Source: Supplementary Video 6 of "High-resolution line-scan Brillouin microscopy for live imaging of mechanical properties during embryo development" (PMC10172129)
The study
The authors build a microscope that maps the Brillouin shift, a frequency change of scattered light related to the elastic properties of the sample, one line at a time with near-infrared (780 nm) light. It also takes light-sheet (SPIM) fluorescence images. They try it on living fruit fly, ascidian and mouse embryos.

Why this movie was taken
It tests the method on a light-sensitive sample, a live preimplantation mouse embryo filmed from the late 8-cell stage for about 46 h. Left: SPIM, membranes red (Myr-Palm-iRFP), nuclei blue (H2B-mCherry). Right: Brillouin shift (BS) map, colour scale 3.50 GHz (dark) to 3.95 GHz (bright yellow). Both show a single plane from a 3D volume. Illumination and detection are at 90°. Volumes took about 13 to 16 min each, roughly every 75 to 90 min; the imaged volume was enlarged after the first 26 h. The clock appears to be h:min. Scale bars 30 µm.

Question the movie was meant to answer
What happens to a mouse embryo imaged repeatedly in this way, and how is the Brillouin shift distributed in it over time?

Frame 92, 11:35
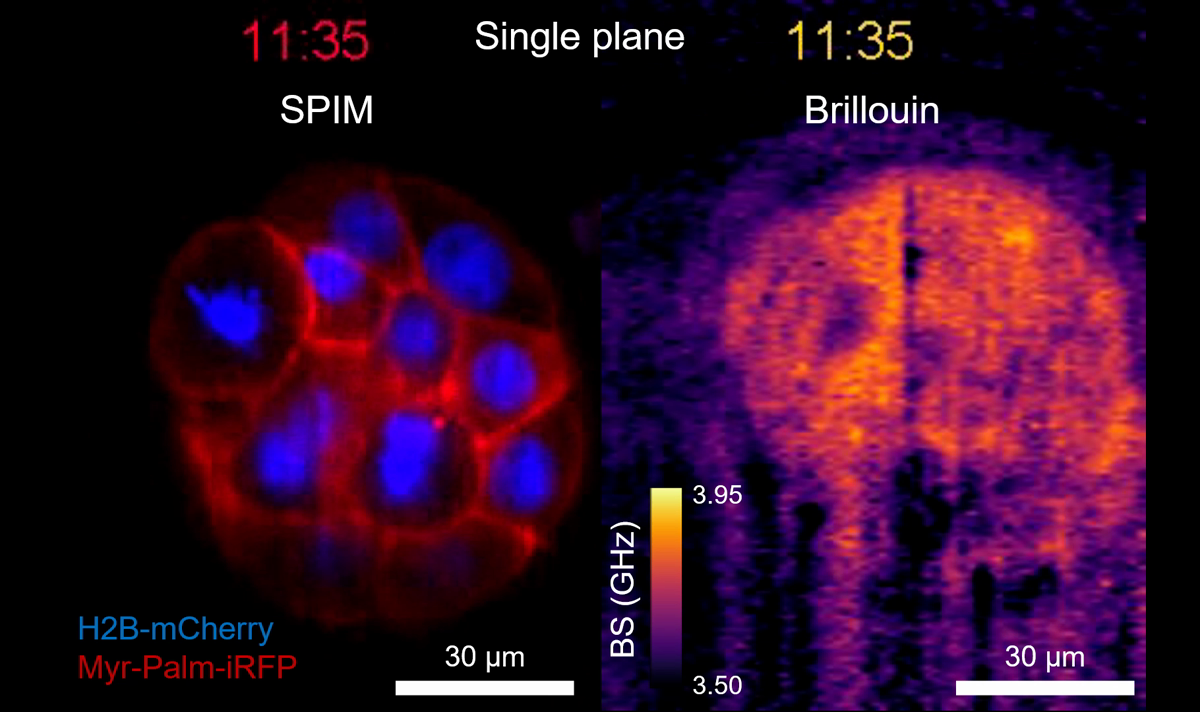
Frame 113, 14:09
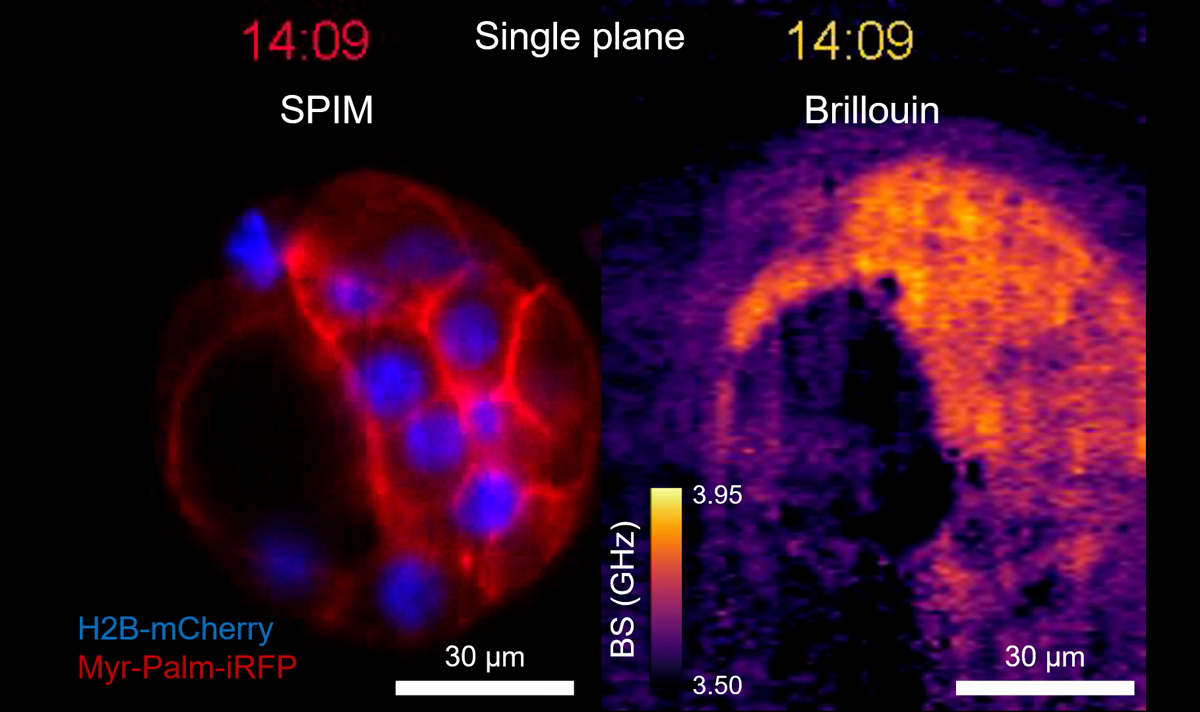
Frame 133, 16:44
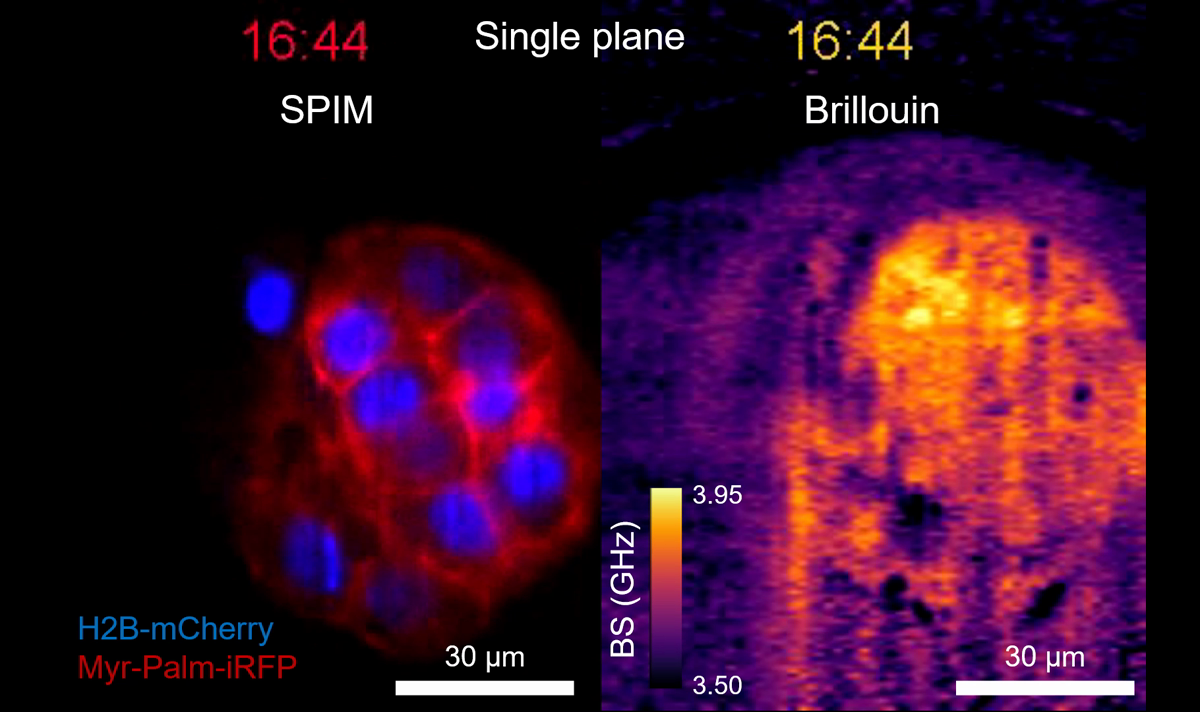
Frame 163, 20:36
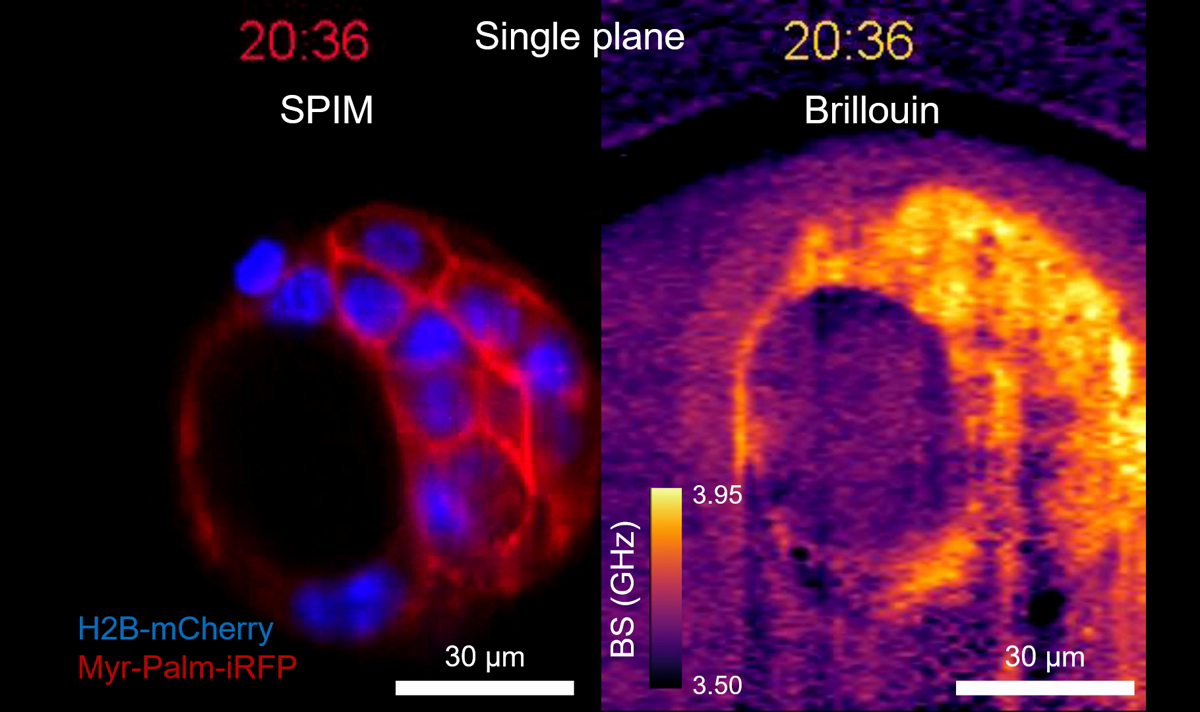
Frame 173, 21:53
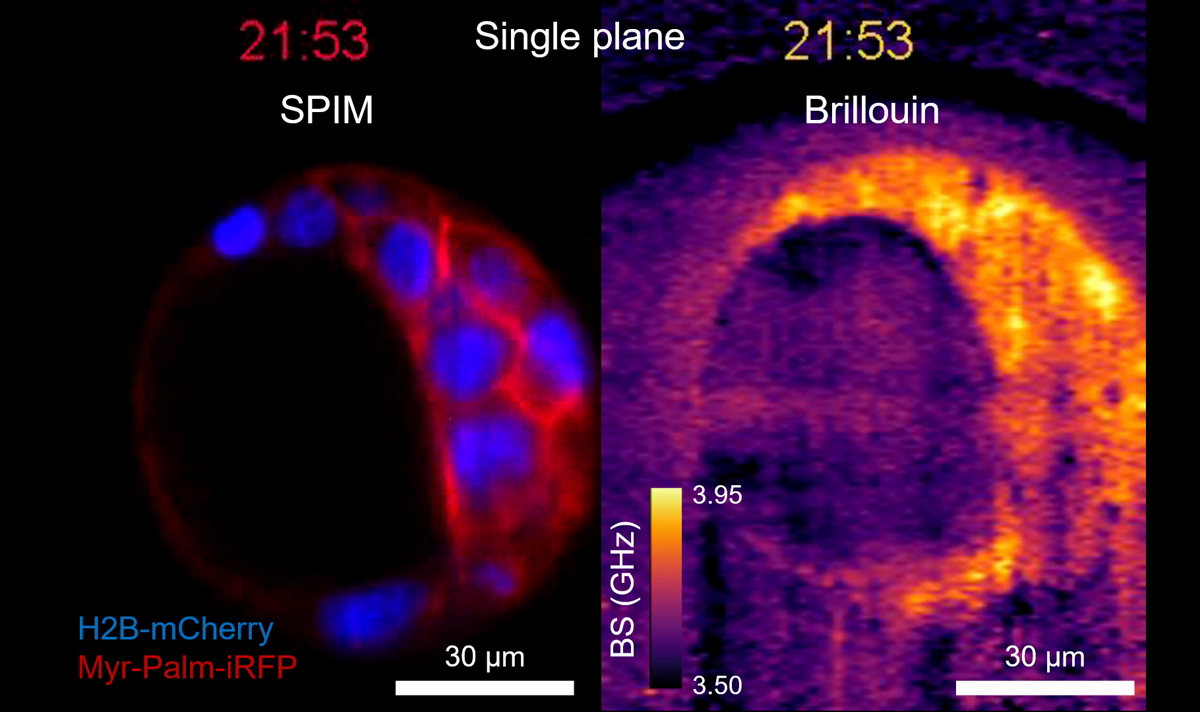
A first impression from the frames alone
A cell lost from the surface after a nearby division may precede the first full collapse. Frames: an outer cell in this region is mitotic at 11:35. Two close nuclei lie there at 12:52, and one site has compact angular chromatin at 14:09. Myr-Palm-iRFP is bright just beneath it at 14:09-15:27. By 16:44 the chromatin is outside the retracted embryo and the lumen has collapsed. Knowledge: trophectoderm must stay sealed to hold fluid, and dividing or extruding cells can weaken junctions. Inference: one daughter may have failed after division and been extruded, leaving a temporary leak next to the lumen. Lineage continuity across 75-90 min gaps is not established, and a rounder body seen from 00:00 complicates identity.

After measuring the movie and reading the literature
Cell shed from embryo before its first collapse
In one mouse embryo a surface cell seems to condense its DNA and end up outside before the first collapse, but the fluid cavity was still larger one time point later, so the movie does not show that losing this cell caused the leak.

A blastocyst holds fluid because its outer layer, the trophectoderm, is sealed. The first reader suggested that an outer cell failed after dividing, was pushed out, and left a leak that caused the first full collapse.

The decisive tests are missing: there is no 3D track, junction marker, lumen dye or death marker, and only one embryo. The one causal test the movie allows went against an immediate leak. With condensed chromatin already at the surface, the lumen in this plane grew from about 700-800 to 1,277 square micrometres between 14:09 and 15:27, and was gone at 16:44. A delayed leak between samples remains possible. By eye the embryo contracted at least four times; the body was newly released at this site in one, and already outside in the other three. Exclusions elsewhere were not counted, and a further compact body lies outside the opposite side from 18:01. Ordinary cycling, or a leak at another cell, is at least as good an explanation.

The images themselves are as described, for one body in one embryo. A bulging mitotic cell is present at 11:35, ordinary nuclei at 12:52, and compact angular chromatin at 14:09; compact chromatin lies outside the shrunken embryo at 16:44. The main worry was a polar body. In the projection of the same embryo a bright round body is found at 11 of 11 time points before 14:09, and the angular chromatin is then a second object beside it. This makes a shed cell the better reading, about 75%, but not certain: the round body was linked by brightness, and another bright compact object at 10:18 is unexplained. The body often looks two-lobed, so "one daughter" may be too specific. Descent from the 11:35 mitosis is plausible but untracked.

The Brillouin map does not settle it. The shift at the body falls from 3.76 to 3.62 GHz between 12:52 and 16:44, but the 11:35 cell already reads 3.71, later values swing widely, and a high-shift patch lies near the detached body at 30:54.

The paper calls expansion and collapse normal and reports no photodamage; I found no mention of this cell in its mouse text, Extended Data Figs 8 and 9, Supplementary Information or peer review file. Cells extruded into the perivitelline space are known in bovine blastocysts, and a human study already links poor sealing or excluded cells with collapse. What is left is one dated mouse example.

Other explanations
1. Polar body. For: a polar-body-like round object is adjacent, and a second bright compact object at 10:18 is unexplained. Against: no second bright object near the site at 12:52; angular shape at 14:09. About 15%. Debris or another source, about 10%.
Causes of the first collapse:
2. Extrusion opened the leak (the reader). For: same side as the cavity; condensation (12:52-14:09) precedes collapse (15:27-16:44) by 1.3-3.9 h. Against: lumen grew meanwhile. By eye there are at least four contractions (16:44, 30:54, 35:31, 43:12); the body was newly released at this site in 1 of 4 and already outside in 3 of 4. About 10%. New exclusions elsewhere were not counted.
3. Ordinary cycling, or a leak at another cell. For: repeated cycles; other bright compact nuclei in the cavity wall at 15:27, mitotic state unresolved. About 60%. Undetermined, about 30%.
Other points:
4. Collapse completed the separation. Chromatin condensed earlier, but detachment is clear only at 16:44. About 35% for that step.
5. Mitotic arrest rather than death. Angular chromatin fits; not distinguished. About 20%.
6. Phototoxicity. Not testable here; paper reports none.
7. Display or splice artefact: seen in plane and projection at successive times. Below 3%.

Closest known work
Nearest opened: PMC7813684, bovine: over 42% of expanded blastocysts have fragments in the perivitelline space; about 37% of extruded cells TUNEL negative. Same: cells left in that space. Differs: bovine, endpoint, no timing against collapse.
Nearest for the causal idea, opened: PMC11247853, human: its discussion already proposes that poor sealing, and excluded blastomeres or debris, may lead to collapse, with most re-expanding within 3 h. Differs: correlational; excluded cells as an obstacle, not a hole.
Left as new: only one dated mouse example with a Brillouin map.
PMC13641924 (opened): mouse light-sheet tracing, apoptosis and apical abscission after Tead4 knockdown; mainly inward movement.
PMC12043133 (opened): Na+ rise before one mouse blastocyst collapse.
PMC6972754 (opened): H2B-mCherry mouse segregation errors; no exclusion passage found.
PMC6912163 (opened): no match for collapse. PMC13571819 (opened): review citing burst-heal lumen oscillations.
PMC7539487, PMC10310642 (abstracts): human blastocysts expel cells. PMC4820631 (abstract): apoptosis of aneuploid mouse cells.
Mitosis as a leak site in mouse trophectoderm is from memory; checks did not retrieve it.

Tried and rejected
A check outline lost the dim trophectoderm from 15:27; replaced by a check, usable for the lumen only at 14:09-15:27 and 19:18-21:53. Later areas rejected (contour leaks to background). Chromatin amount rejected (saturation).
Brillouin loss at the body is not kept as a finding: the 11:35 mitotic cell already reads 3.714 GHz, some other nuclei at 11:35 read 3.71-3.72, values after 18:01 swing from 3.724 to 3.856 to 3.566, and at 30:54 and 35:31 a bright, high-shift patch lies near the detached body. Panel offset (560 px) was checked only before 27:50.
Mitoses or exclusions before each collapse were not counted: projected nuclei overlap.

